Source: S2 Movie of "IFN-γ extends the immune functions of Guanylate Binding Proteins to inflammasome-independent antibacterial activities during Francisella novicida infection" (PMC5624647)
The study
The authors infect mouse bone marrow-derived macrophages with Francisella novicida, a bacterium that replicates in the host cytosol, and test what guanylate binding proteins (GBPs, interferon-inducible GTPases) and inflammasome components do in the response of the cells.

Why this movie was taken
It follows IFN-γ-primed macrophages (100 U/ml for 16 h) infected at a multiplicity of infection of 1; a companion movie shows unprimed cells. Four columns, left to right: wild type; Gbpchr3-KO (lacks the chromosome 3 GBP genes); Casp1-/- (in the caption Casp1-/-Casp11-/-, lacking both inflammatory caspases); Asc-/- (lacks an inflammasome adaptor). Top row: bright-field; bottom row: wheat germ agglutinin (WGA, cyan), which binds cell membrane glycoproteins; its intensity is used to measure cell retraction. Red, in both rows, is presumably propidium iodide, which enters cells whose plasma membrane has become permeable. One image every 30 min, from 3 h to 23 h after infection; the small red number in each panel appears to be a frame counter. Scale bar 50 µm. No uninfected cells are shown.

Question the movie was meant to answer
Do the infected macrophages of each genotype die, when, and with what changes in cell shape and WGA staining?

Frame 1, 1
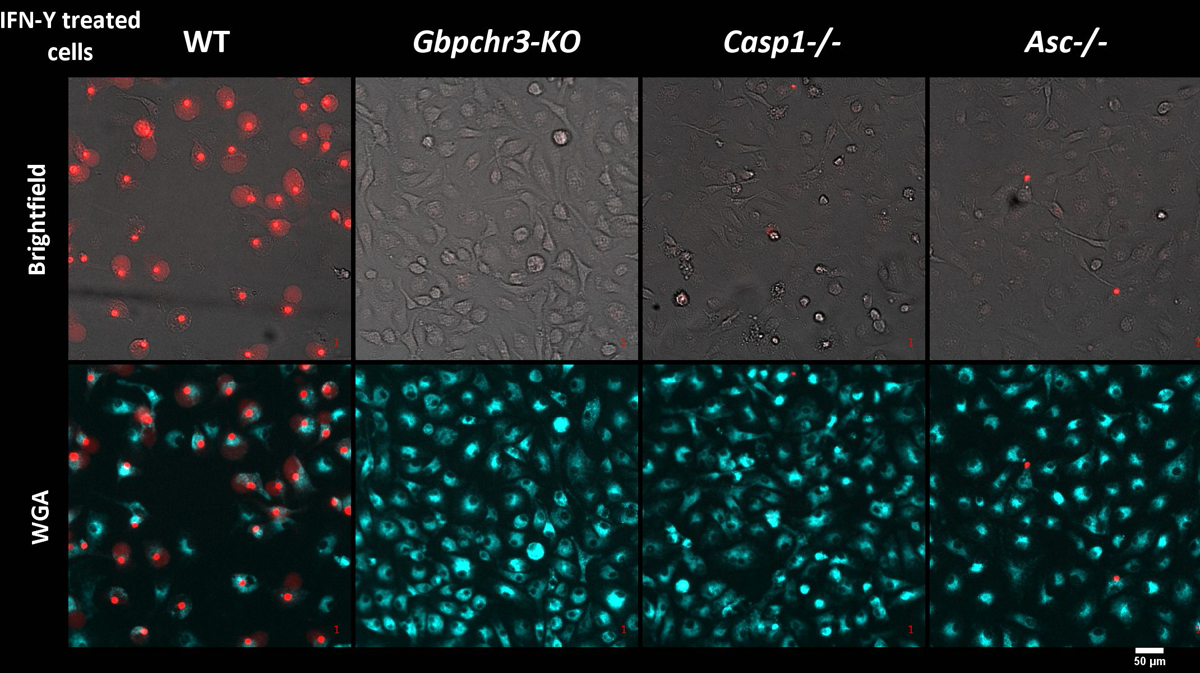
These are bone marrow-derived macrophages, which engulf *Francisella novicida*, a bacterium that escapes the phagosome and replicates in the cytosol. From other work, IFN-γ raises GBP levels, and GBPs help break open cytosolic bacteria. The released DNA is sensed by AIM2, which recruits ASC and activates caspase-1. Caspase-1 cleaves gasdermin D, whose pores cause lytic death (pyroptosis). Each knockout removes one step, so the movie asks whether cells still die without it, and in what form.

At the first time point, nominally 3 h after infection, most visible wild-type macrophages have already lost membrane integrity. The presumed propidium iodide fills compact, bright nuclei inside swollen, rounded cell bodies, as expected of pyroptosis. Gbpchr3-KO macrophages remain spread and essentially dye-free, and Asc-/- cells are mostly spread with only a few positive spots. Casp1-/- macrophages are mixed: many are spread, but some are shrunken or broken into clusters of blebs, mostly without strong dye entry. That looks apoptosis-like, possibly through the caspase-8 that ASC can recruit, though no caspase is reported here.

WGA mostly marks a patch beside the nucleus, probably Golgi or endocytic membrane, and is brightest in rounded, compact cells. Bacteria are not visible and there is no uninfected control, so scattered deaths cannot yet be attributed to infection.

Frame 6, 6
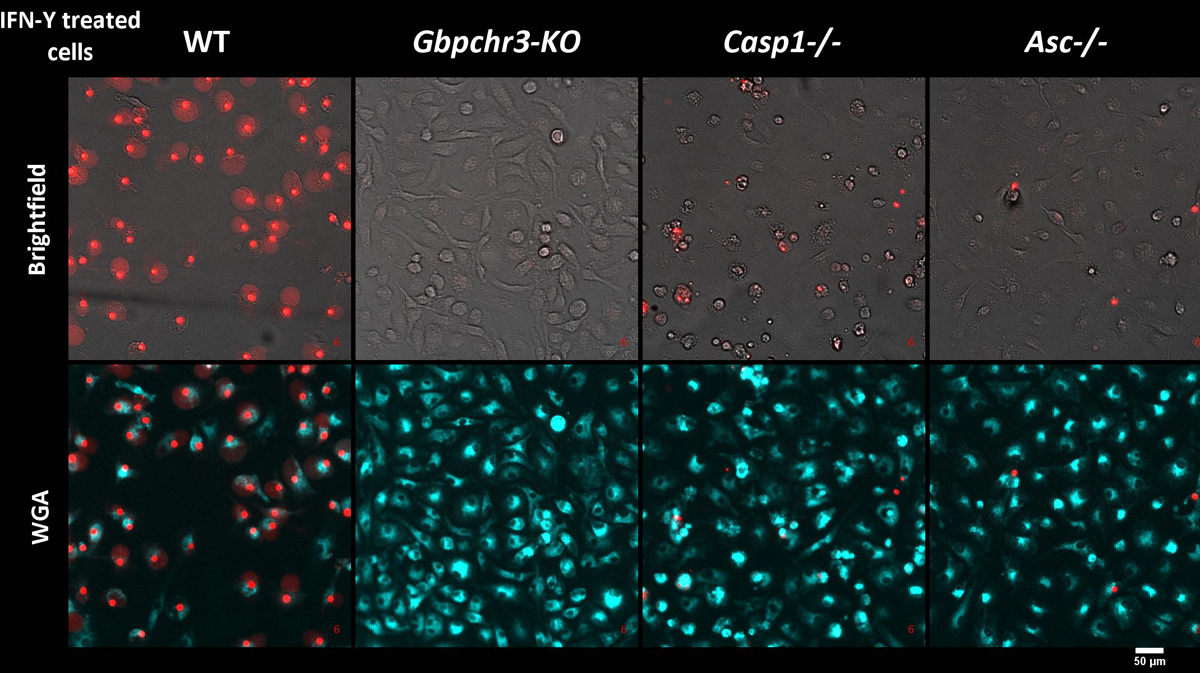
Casp1-/- macrophages are now dying in growing numbers, by a slower route than the wild type. Over these 2.5 h, more of them retract, round up and break into blebs, and their WGA signal condenses into bright, compact bodies. Membrane failure follows: a cluster that was already blebbed but nearly dye-free at the start takes up dye only later, and many rounded cells still exclude it. Shrinkage and fragmentation before permeability fit apoptosis with secondary necrosis, and argue against early gasdermin D pores.

Asc-/- macrophages, which lack the adaptor, stay mostly spread, with only a few rounded or dye-positive cells. Gbpchr3-KO cells also largely keep their shape; a few round up in a small group without strong dye entry, which could be early death or division. This contrast supports a GBP- and ASC-dependent signal that reaches another executioner, probably caspase-8, when caspase-1 and -11 are missing.

Wild-type lysis is still finishing: about ten more macrophages, spread and dye-free at 3 h, lose membrane integrity, taking the dye-positive nuclei from about 32 to 43 in this field. Earlier corpses persist as swollen, dye-filled bodies, so most of the wave preceded the movie but its tail is visible here.

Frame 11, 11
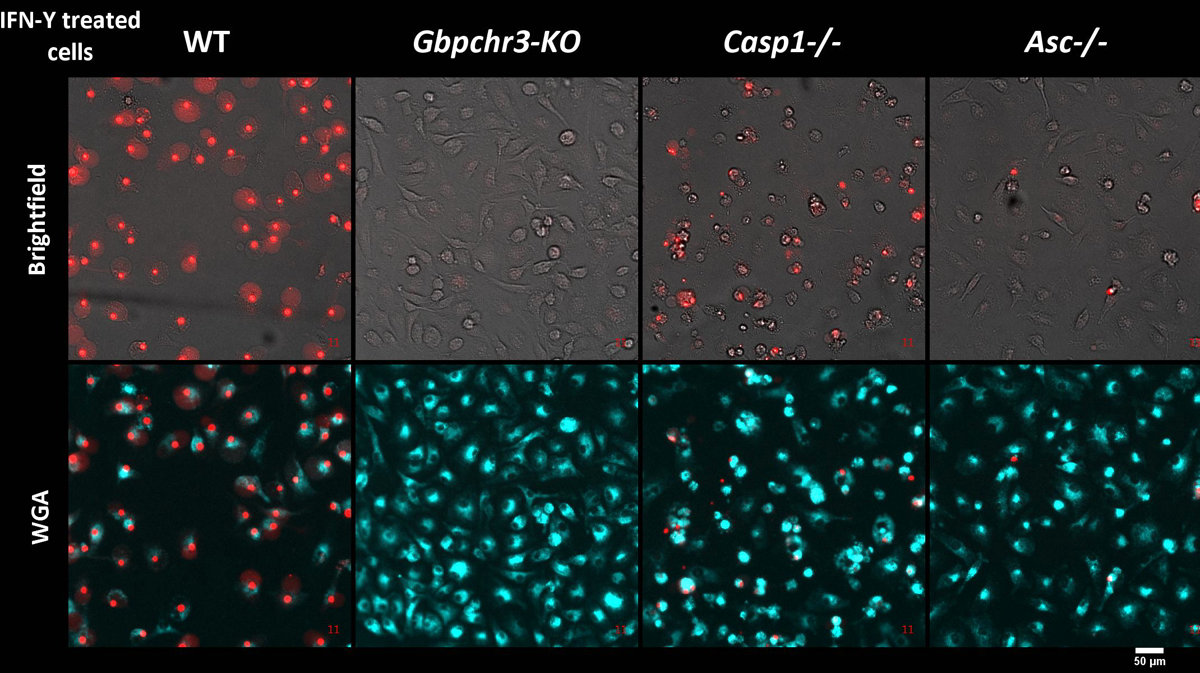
Casp1-/- macrophages move further through their slow death between about 5.5 and 8 h, and some now reach the lytic stage. Fewer spread cells remain as more retract and bleb, concentrating WGA into compact bodies. Dye enters more of the already rounded or fragmented cells, but unevenly and without the uniform swelling of wild-type corpses. This strengthens the case for apoptosis-like death followed by secondary necrosis. Some WGA-bright bodies gather in large, vacuolated clusters, which could be fragmenting cells or neighbours engulfing corpses.

Gbpchr3-KO macrophages remain mostly spread and dye-free, and for them rounding is not a commitment to death. One rounded cell becomes two equal, dye-free bodies within a single 30 min step and is spread again in the next, as expected of division, although two separate daughters are not followed. Another cell that had stayed rounded flattens again. Cells in the small rounded group also still exclude dye, weakening the early-death reading. Asc-/- cells mostly stay spread, with only a few more rounded. Neither population yet shows the widespread death that bypasses caspase-1.

Wild-type nuclei stay dye-bright while the diffuse dye in their swollen bodies starts to fade, probably through loss of cytoplasmic RNA, though bleaching could contribute.

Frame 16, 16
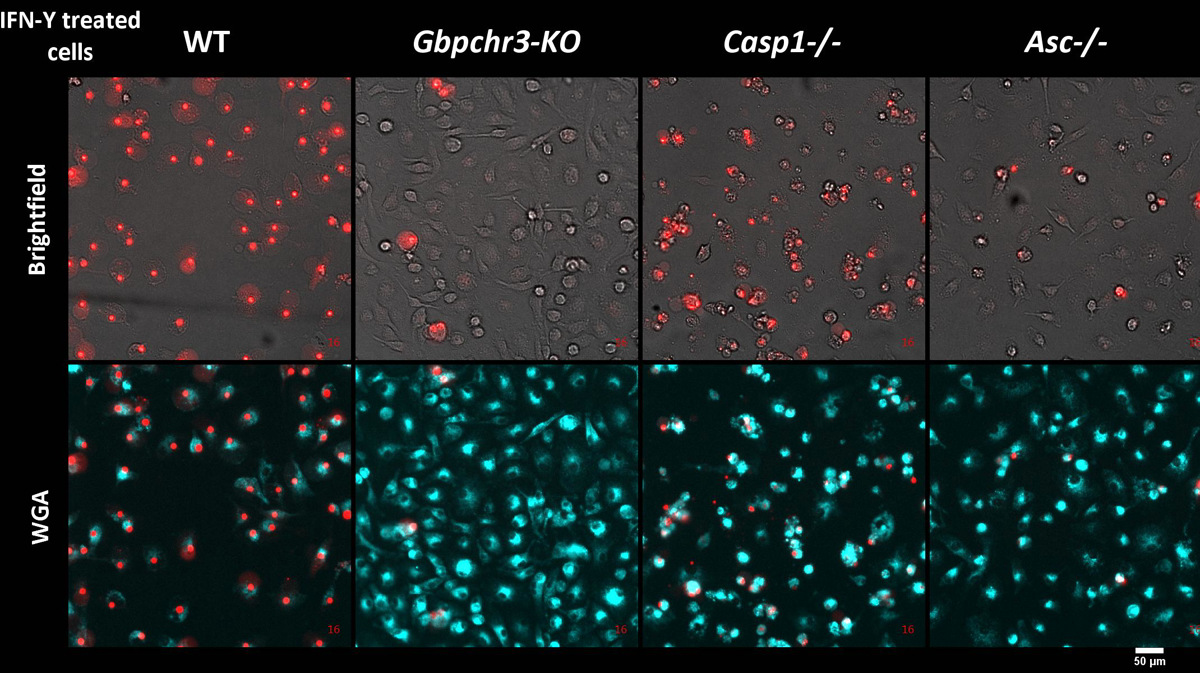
Some Gbpchr3-KO macrophages now die lytically, hours after the wild type. Between about 9 and 10.5 h, the first cells fill with dye within single 30 min steps; others follow, while most neighbours stay spread or rounded but dye-free. Their swollen, broadly stained bodies resemble the early wild-type corpses more than Casp1-/- fragments. Because these cells retain caspase-1 and ASC, late pyroptosis is plausible: without these GBPs, less bacterial DNA may reach AIM2, delaying the signal rather than abolishing it. Damage from bacterial growth is an alternative the movie cannot exclude.

Casp1-/- macrophages continue toward secondary necrosis, as dye gradually enters more cells and blebs that were already compact and WGA-bright. Asc-/- macrophages round up in greater numbers, and a few more take up dye. ASC loss therefore does not fully protect them, though background death remains possible.

Wild-type corpses keep dye-bright nuclei while their cytoplasmic staining fades further.

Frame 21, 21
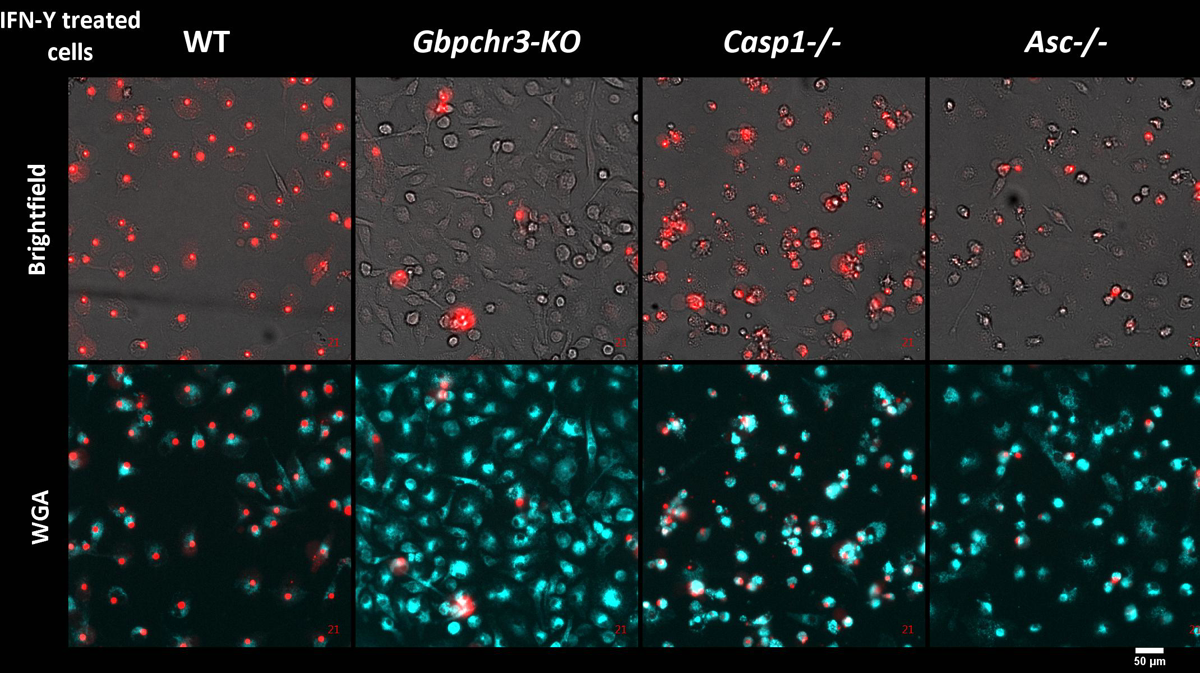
Casp1-/- macrophages now lose membrane integrity in the largest numbers so far. Between about 10.5 and 13 h dye-positive bodies in the field rise from about 40 to above 60; most cells are already compact or fragmented, and a large blebbed cluster that had excluded dye becomes permeable. Retraction long before this wave of dye entry further supports apoptosis with secondary necrosis.

The Gbpchr3-KO population keeps losing single macrophages, while most of its cells stay spread or round without taking up dye. More cells become dye-positive late in the interval, some within a single 30 min step, so the cells appear to cross their death threshold asynchronously. Neighbours with long processes gather around one swollen corpse, which later breaks into bright, dye-rich pieces. They may be probing or engulfing it, but uptake is not resolved.

Asc-/- macrophages continue to retract into small, WGA-bright bodies, and some of these now become permeable, with dye-positive bodies rising from about 6 to 13. An ASC-independent death is therefore emerging, in the same order of retraction then dye entry, though infection stress or background death could contribute.

Among the persistent wild-type corpses, a spindle-shaped, dye-free cell appears, so at least one macrophage escaped early lysis or was never infected.

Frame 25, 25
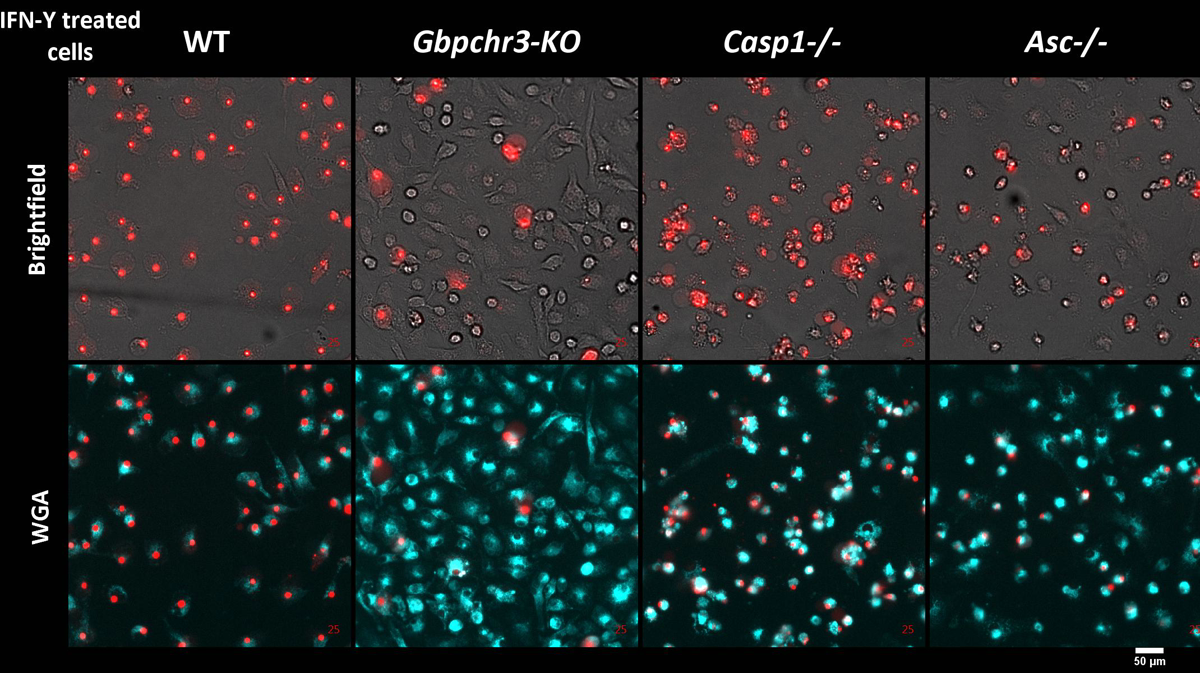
Surviving Gbpchr3-KO macrophages now appear to be clearing their dead neighbours while single cells keep dying. Between about 13 and 15 h, the swollen corpse surrounded by processes collapses within one 30 min step. In the next step, two dye-rich pieces, probably from this corpse, lie about 60 µm away against a WGA-bright cell, while smaller dye specks stay with other cells near the old site. The larger pieces then fade into a diffuse patch over the WGA-bright cell. This strengthens the engulfment reading: neighbours probably divide up the remains and degrade their nucleic acid, although the movie does not resolve a phagosome, and leakage could also dim the dye. Elsewhere, a few more cells abruptly swell and fill with dye, but most still exclude it, so death remains asynchronous and incomplete.

Asc-/- macrophages lose membrane integrity faster: dye-positive bodies rise from about 13 to 23, mostly among cells already rounded and WGA-bright, some of them blebbed. Retraction before permeability now favours a slow, ASC-independent death over simple detachment, perhaps apoptosis or bacterial damage.

Dye entry in Casp1-/- remains has nearly levelled off, so their lysis is largely complete, although one elongated cell still stretches out from a corpse cluster. Wild-type corpses change little, and the spindle-shaped cell stays dye-free.

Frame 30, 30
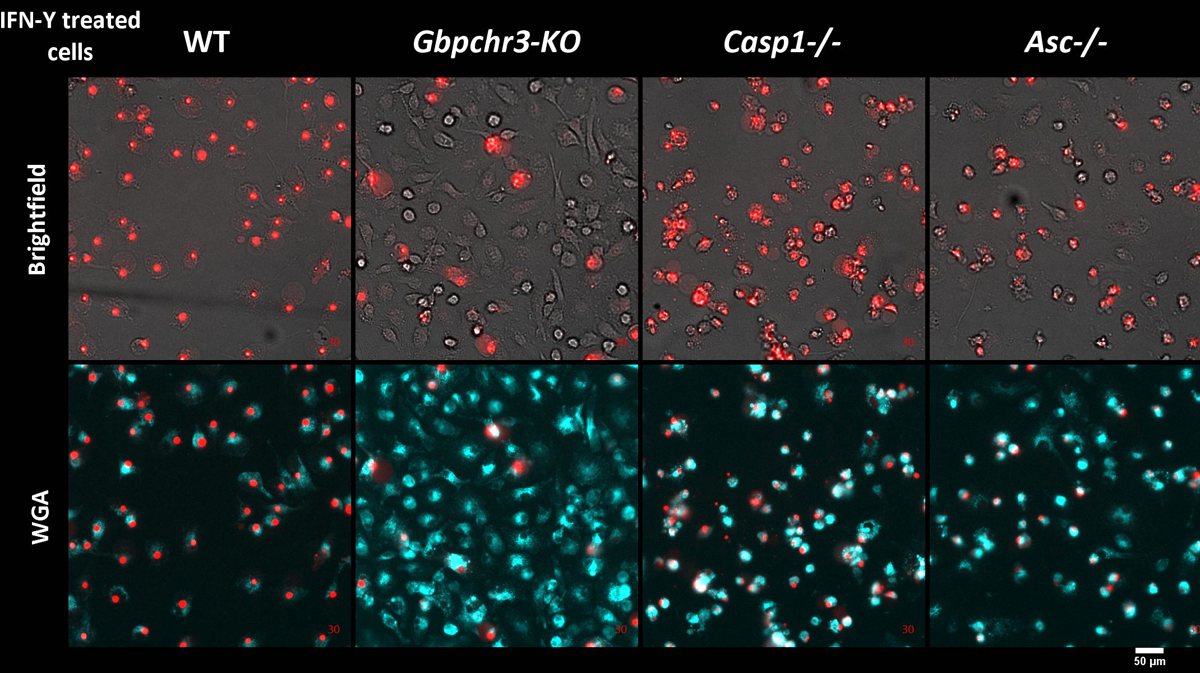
One of the last extended *Casp1-/-* macrophages now collapses, and appears to drag the dead with it. Its long, thin body stays stretched from a corpse cluster for about 1.5 h, with a dimly dye-stained nucleus at its base, then is lost within one 30 min step. Two WGA-bright bodies now lie along its former path, both already dye-positive, and the blebbed corpse beside its base is gone from its old place. The retracting cell probably pulled that corpse about 100 µm, so adhesion between dying cells helps build the clusters. Retraction is fast, but because dye may already have been entering the extended cell, this death does not show retraction before permeability. The dim nucleus could instead belong to an adjoining corpse.

*Gbpchr3-KO* macrophages still die singly, as a few more swell and fill with dye. Two older corpses shift among living neighbours, and the dye in one condenses into a compact, WGA-bright mass, probably through handling or engulfment, though passive collapse is possible.

More *Asc-/-* cells become dye-positive after rounding, while a few stay spread, so this death remains slow. Wild-type corpses are essentially unchanged, but the spindle-shaped survivor loses its form at about 17.5 h and becomes a granular, still dye-free patch; dying or flattening cannot be told apart.

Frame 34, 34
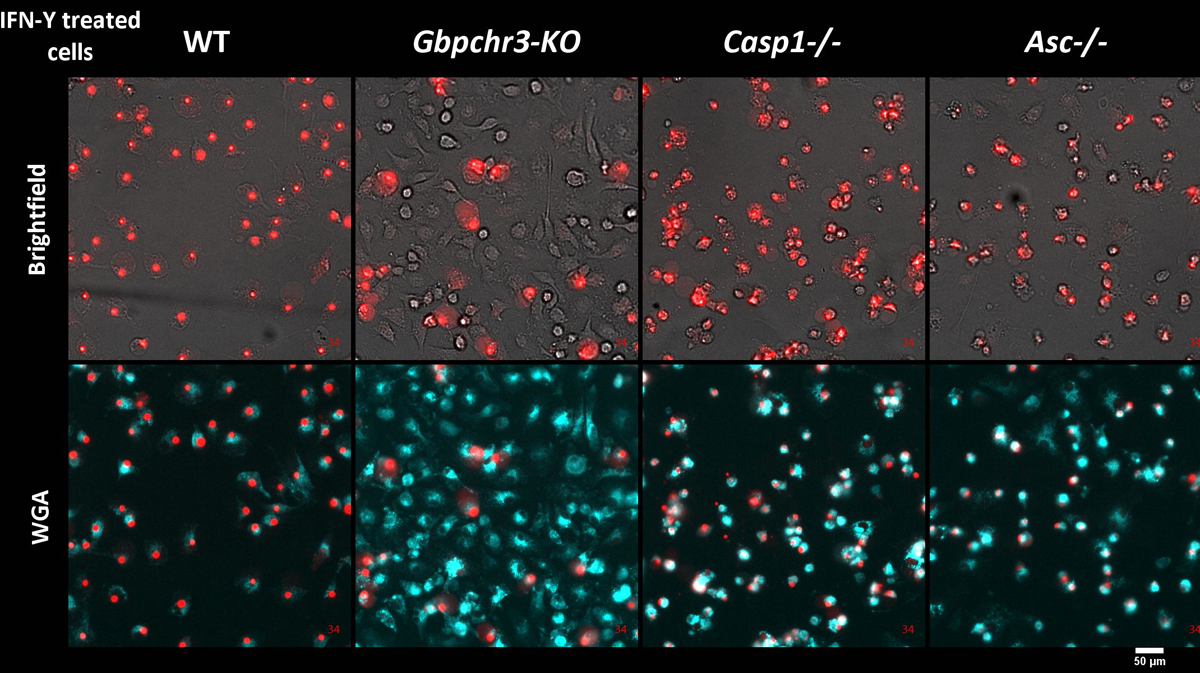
More *Gbpchr3-KO* macrophages now cross into lytic death, though many neighbours stay spread and dye-free. Within one 30 min step, about an hour into this interval, one cell balloons and fills with dye around a brighter nucleus, then changes little for another hour. At least one rounded, dye-free cell nearby also becomes permeable, so rounding can precede lysis. Abrupt swelling again suggests pyroptosis, perhaps through delayed AIM2-ASC signalling, but bacterial damage remains possible.

Living neighbours probably push or pull the two older corpses together. The compact, WGA-bright mass I described in one of them did not last, which weakens the idea that it was an engulfed, condensing body. Another corpse fades, consistent with degradation or leakage of its nucleic acid.

*Asc-/-* macrophages continue their slow progression, with fewer spread cells and a few more dye-positive among those already rounded. *Casp1-/-* remains and most wild-type corpses change little.

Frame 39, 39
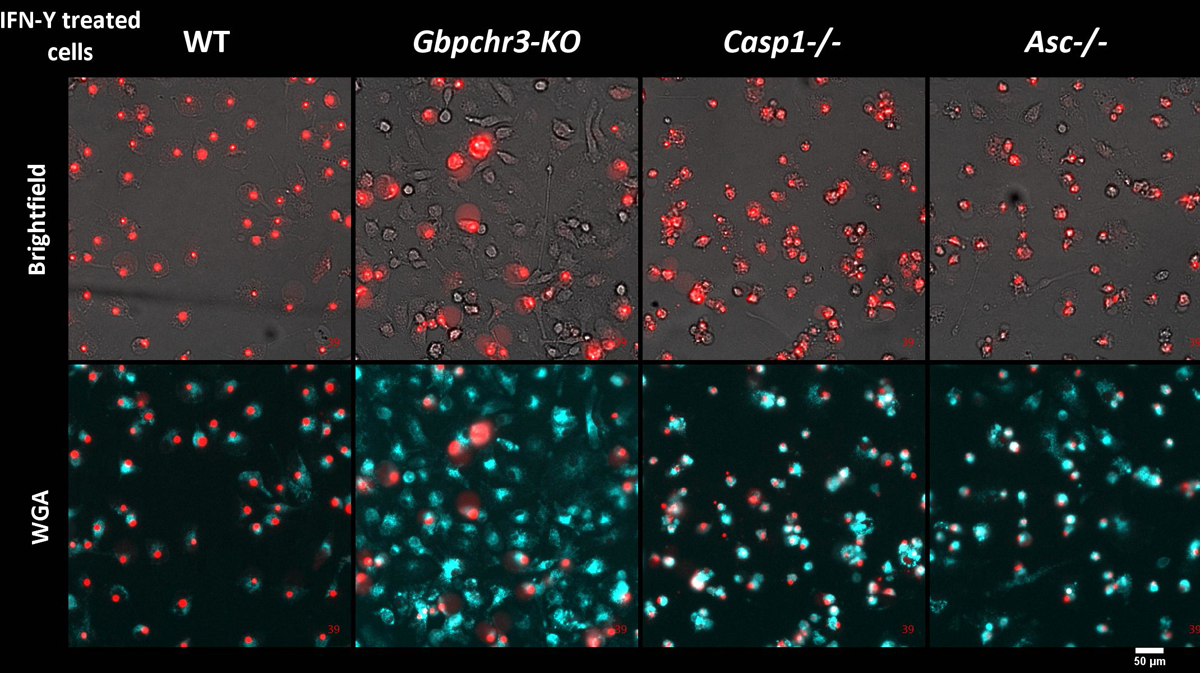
Single *Gbpchr3-KO* macrophages keep crossing into lytic death at nearly 22 h, while many neighbours stay spread and some keep long, thin processes. Dye-positive cells now accumulate faster than in earlier hours, one within the last 30 min step, and other corpses persist as ballooned bodies. These abrupt, scattered deaths fit delayed pyroptosis, with caspase-1 and ASC still present, but bacterial damage remains possible. The dye-free cells may be uninfected, or infected but below the signalling threshold. Rounding alone does not mark the doomed: one large cell that had been rounded for about 2 h flattens into a broad, dye-free sheet.

Early in the interval a new dye-filled body appears within one 30 min step beside the two older corpses, where a rounded, dye-free cell had been, so probably a fresh lysis. The three shift repeatedly among living cells, then appear as two large, dye-filled bodies. They probably stick together or overlap after being pushed by neighbours; no engulfment is resolved.

*Asc-/-* macrophages continue slowly: most are rounded, a few more appear dye-positive, and at least one stays elongated without dye. ASC loss therefore slows but does not prevent death, although background death is uncontrolled. *Casp1-/-* remains and wild-type corpses barely change.

